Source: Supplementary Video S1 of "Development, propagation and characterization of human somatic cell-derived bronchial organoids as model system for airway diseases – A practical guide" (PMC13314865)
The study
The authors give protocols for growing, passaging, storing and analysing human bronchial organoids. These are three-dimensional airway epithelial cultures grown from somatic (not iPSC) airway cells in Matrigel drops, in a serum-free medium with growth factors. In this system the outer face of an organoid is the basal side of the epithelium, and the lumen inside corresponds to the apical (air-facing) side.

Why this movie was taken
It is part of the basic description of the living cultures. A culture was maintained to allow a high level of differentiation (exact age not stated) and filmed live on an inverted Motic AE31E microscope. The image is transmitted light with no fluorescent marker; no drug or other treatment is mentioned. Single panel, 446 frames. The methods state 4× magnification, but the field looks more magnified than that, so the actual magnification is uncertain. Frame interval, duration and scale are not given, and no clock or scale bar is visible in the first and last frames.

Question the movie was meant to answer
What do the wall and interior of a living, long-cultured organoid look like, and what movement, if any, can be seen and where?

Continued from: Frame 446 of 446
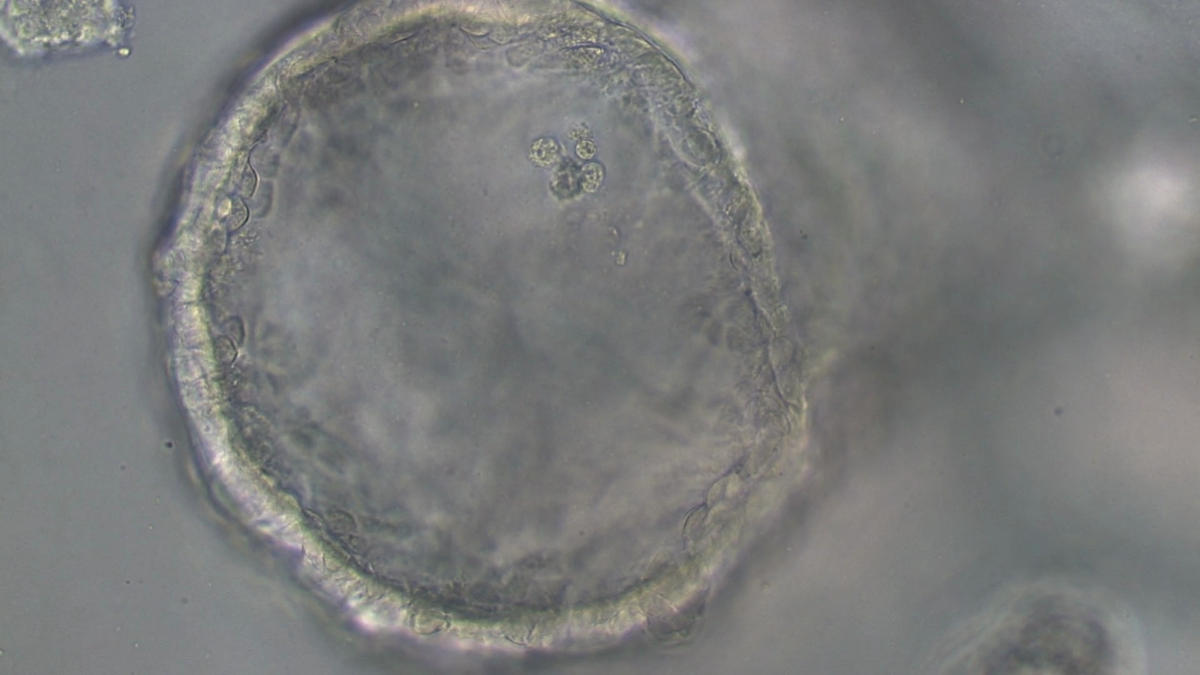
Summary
Bronchial epithelium here encloses a lumen, with its basal face outward and its apical face inward. Known airway biology would have basal cells renew the wall, secretory cells supply mucus and ion transport hold fluid inside, but no marker identifies these cells. With no time scale, I give frames. The wall, domed cells and lumen size stay stable throughout (1–446), with no visible extrusion or swelling. From the first frames, many cell-sized patches around the apical surface change texture at every frame. The clearest in profile is a tuft between two groups of domed cells, with fine streaks from frame 1 onward. Many patches repeat every two to four frames or so, each keeping its own rhythm. Cilia beating fast, cell by cell, almost certainly explain this. The fluid flows throughout: specks in the middle of the lumen run toward the domed wall, roughly one granular-cell diameter per 20 frames, and faster as they near it. Some particles travel back toward the granular cell cluster (about 144–168 and 222–254). The cluster rocks as a unit but stays in place.

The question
Largely answered. The organoid has a continuous epithelial wall with domed apical cells, around a largely clear lumen holding granular, probably shed cells and debris (frame 1). Movement is of three kinds: rapid shimmer at patches all around the inner wall, an organized current in the lumen, and rocking of the tethered cluster. Nearly all specks that could be followed in the middle of the lumen moved toward the domed wall in every interval. The shared course, the speeding up near that wall and the opposed streams fit ciliary pumping better than Brownian motion or settling; convection is not excluded outright. Healthy human airway organoids show a similar directional mucosal spin, which outer dynein arm mutations abolish [PMC8647008]. The true beat frequency cannot be given, because the frame interval is unknown and cilia may beat more than once between frames. Neither cell identity nor barrier function is tested.

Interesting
1. Neighbouring patches keep different rhythms for the whole movie, for example about 2.5 and 2.7 frames on the wall farthest from the granular cluster. Multiciliated cells may therefore beat independently, each at its own rate. I am confident of the separate rhythms, less so of what sets them. High-speed imaging would give true frequencies, and acetylated tubulin and FOXJ1 staining of the same organoid would show whether each patch is one cell or several.

2. Domed cells flank the active tuft and hold their shape for the whole movie. They could be secretory cells with swollen apices, or cells extruding too slowly to see. Confidence is low. MUC5AC and SCGB1A1 staining, a caspase-3/7 reporter and imaging over days would separate these.

3. The granular cells rock together yet stay put while particles stream past, so mucus may hold them on an elastic tether, or they may be attached to wall above or below this plane. Z-stacks would locate them, and a viability dye would show whether they are dying. Injecting a mucus-reducing agent would test whether they come loose, and injected beads would map the whole circulation.

